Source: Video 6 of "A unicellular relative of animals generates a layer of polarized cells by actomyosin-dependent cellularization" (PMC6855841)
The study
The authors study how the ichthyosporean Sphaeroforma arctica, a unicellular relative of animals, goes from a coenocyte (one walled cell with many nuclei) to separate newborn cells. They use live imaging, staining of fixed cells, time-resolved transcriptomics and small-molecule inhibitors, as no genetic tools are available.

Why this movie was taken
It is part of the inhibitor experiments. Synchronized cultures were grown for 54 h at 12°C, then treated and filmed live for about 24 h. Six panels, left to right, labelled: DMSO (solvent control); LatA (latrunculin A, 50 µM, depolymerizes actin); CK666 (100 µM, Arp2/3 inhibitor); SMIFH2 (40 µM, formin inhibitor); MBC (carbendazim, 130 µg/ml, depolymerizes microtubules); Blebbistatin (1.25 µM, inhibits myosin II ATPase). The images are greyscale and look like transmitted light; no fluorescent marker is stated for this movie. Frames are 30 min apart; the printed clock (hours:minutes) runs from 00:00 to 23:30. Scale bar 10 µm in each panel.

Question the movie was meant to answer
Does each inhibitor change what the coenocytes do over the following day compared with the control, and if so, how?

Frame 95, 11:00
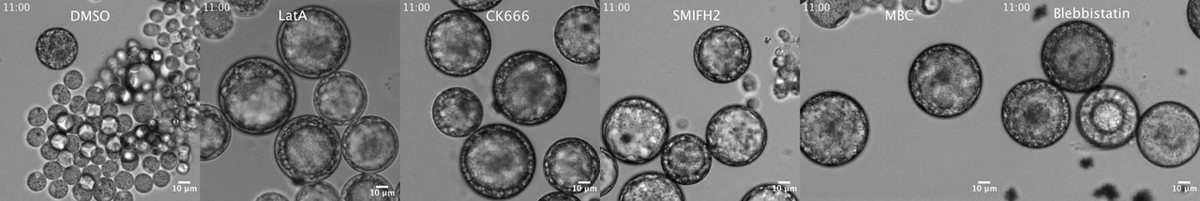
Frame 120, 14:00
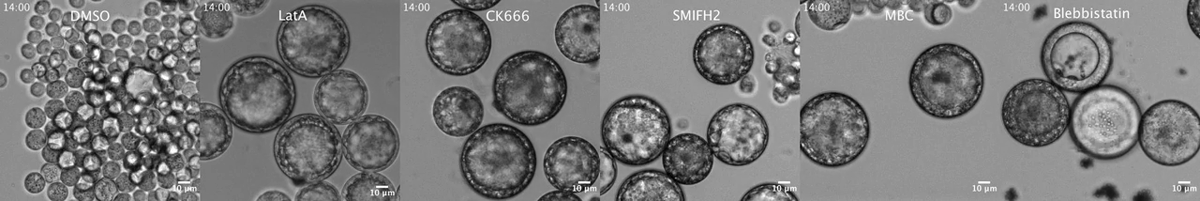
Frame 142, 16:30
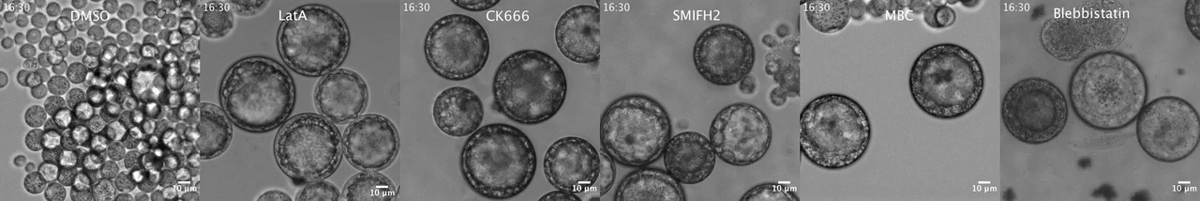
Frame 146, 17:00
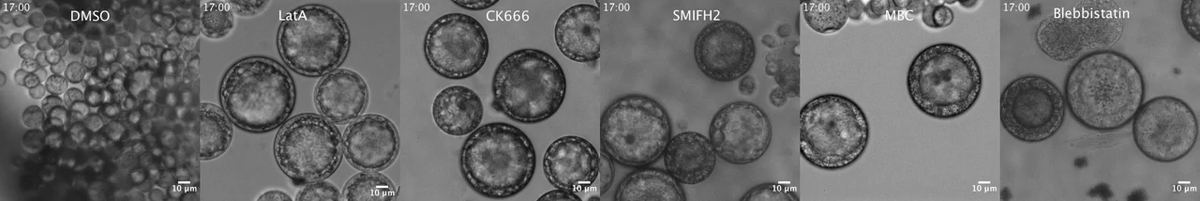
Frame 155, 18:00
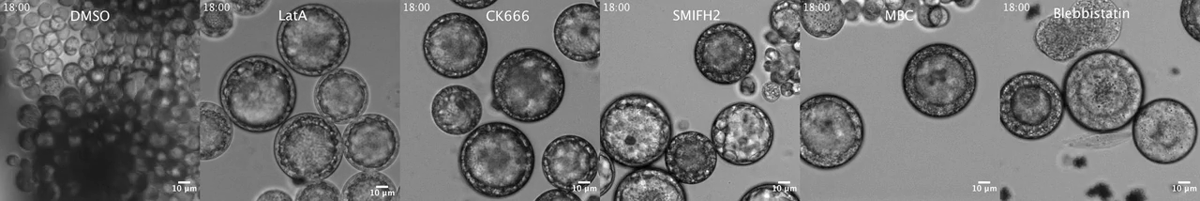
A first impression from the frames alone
Clearing looks like an abortive flip: each coenocyte first reaches a dense stage, then changes within about half an hour. Seen: the three clear at about 11:00, 13:30 and 19:00. Each was dense beforehand (the second darkens from about 10:30, the third from about 13:00), while the pale fourth neighbour never darkens strongly and never clears. Controls also darken before their abrupt internal change. Inference: the drug may act at a cycle stage, with the cell reaching the flip point and losing its internal organization because the furrows are missing. Stage-independent toxicity would be expected to hit neighbours without this prelude. Delayed killing of unevenly staged or unevenly permeable cells remains possible.

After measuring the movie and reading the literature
Undivided giant cells may still shed their wall
In one movie of a many-nucleus relative of animals treated with a myosin II inhibitor, three of four whole cells darkened and then abruptly turned clear; two of the three appear to slip out of their old wall undivided and keep enlarging for hours, while the third broke up.

First the limits: no wall, nuclear or viability stain exists for these cells, frames are 30 minutes apart, and the count is small. What the cells are after clearing is therefore inferred.

Sphaeroforma arctica grows as a walled cell with many nuclei, darkens, divides by membrane furrows, undergoes an abrupt rearrangement called flip, and later opens its wall to free daughters. The reader saw three blebbistatin-treated coenocytes clear in turn and proposed an abortive flip.

The clearing is real in 3 of 4 whole cells: normalized brightness jumps at 11:00 (0.45 to 0.87), 13:30 (0.49 to 0.79) and 19:00 (0.66 to 0.93), after hours of darkening, slower than the reader thought. The pale fourth cell stays flat. Ten cells under four other drugs never rise more than 0.06 in 30 minutes.

In 2 of the 3, clearing is more than lost organization. They are displaced by about 22 and 34 pixels, and a thin collapsed shell appears beside each. Both enlarge; the first goes from about 51 to 77 micrometres over 12.5 hours. I infer that undivided coenocytes leave the mother wall. In the DMSO cell measured, flip does not clear the cell, and brightening comes only with release. So release is the nearer control event. The reader's stage idea is favoured by the order within this panel; the flip label is not supported.

Evidence against is substantial. The second cell broke up. Only the first turns granular again; the third stays clear. The third was slightly enlarging before its jump. Dense cells in SMIFH2 (0.46) and CK666 (0.57) never clear, so darkness alone is not enough, and a LatA cell lightens slowly from 0.71 to 0.88 over three hours. In Video 7 the one whole blebbistatin cell jumps without furrows, but it enlarged beforehand and then plateaued, and no shell is identifiable. In Video 8 the early-treated cell does not leave. Swelling that tears the wall of a damaged cell remains a serious rival.

The paper scores flip and release near zero with this drug and says cellularization is prevented. Its nearest remark is a central big cell released with small ones after late treatment. Whole-cell exit and later enlargement are not described in what I read, nor in the passages read of later S. arctica and chytrid papers. What is left as new is two cells that appear to leave their wall whole. Wall and nuclear stains through clearing would decide it.

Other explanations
R1. Abortive flip with loss of order inside the old wall (reader), about 10%. For: dense prelude; an aborted flip within the preceding 30 min cannot be seen. Against: the measured control flip does not clear the cell; displacement and shells indicate exit in 2 of 3.
R2. Damage: osmotic swelling tears the wall, with or without later survival, about 25% for C1 and C3, and the likeliest account of C2's end. For: sudden loss of density, steady swelling, C3 staying clear, enlargement before the jump in C3 and in the Video 7 cell, debris in the field. Against: smooth round boundary for 4.5-12.5 h and renewed granularity in C1. A viability dye would decide; none was used.
R3. Ordinary cellularization hidden by focus, under 5%. Against: no daughters up to 12.5 h after clearing.
R4. Imaging artefact, under 2%. Against: C4 and debris unchanged at the same times; other panels rise at most 0.06.
R5. Stage-independent toxicity, about 5%. Against: order follows density, and C4 never clears; but C4 shrinks slightly (34.5 to 33 px) and may be unhealthy, so it is a weak control.

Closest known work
Nearest: PMC6855841 (source, opened): same movie and drug, reports the furrow block and, in a late-treated cell, release of a central big cell together with small ones. New beyond it: in 2 of 3 clearing cells, apparent exit of the whole coenocyte with no small cells, a shell left behind, then hours of enlargement.
PMC13710129 (opened at keyword passages; S. arctica microtubules): defines flip and release; drug-treated cells there still divide; cites the 2019 paper for myosin II; no undivided release in the passages read.
PMC11974727 (opened at keyword passages; chytrid): myosin II inhibition blocks cellularization; normal daughters leave an empty mother shell; no exit of an undivided sporangium in the passages read.
PMC8963540 (opened at keyword passages): clumps from incomplete separation after flip; contents are divided, so differs.
PMC6013282 (opened at keyword passages): nuclear divisions on a size-independent timer; related idea, no wall exit.
Established knowledge: cycle events continuing after failed cytokinesis is a common kind of finding.

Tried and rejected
Lamp flicker and focus: normalized to background; other panels do not jump. First tracker run crashed; second lost C1 after clearing and C3 at 23:00-23:30, so C1 was refitted from hand-set centres; C1 fits at 14:30 and 15:00 (scores 8-11) and C3 at 23:00-23:30 are discarded. DMSO fit at 11:00 is poor (score 21); 0.71 is indicative only. Field shift at 19:00 rejected: debris stays in place. A universal density threshold for clearing rejected: dense SMIFH2 and CK666 cells do not clear. Shed shell in Video 7: only a faint haze, not claimed as a wall. Growth after the jump in Video 7 as support: rejected, since enlargement preceded the jump. Literature searches for undivided release found no match, limited to titles and abstracts of open papers.

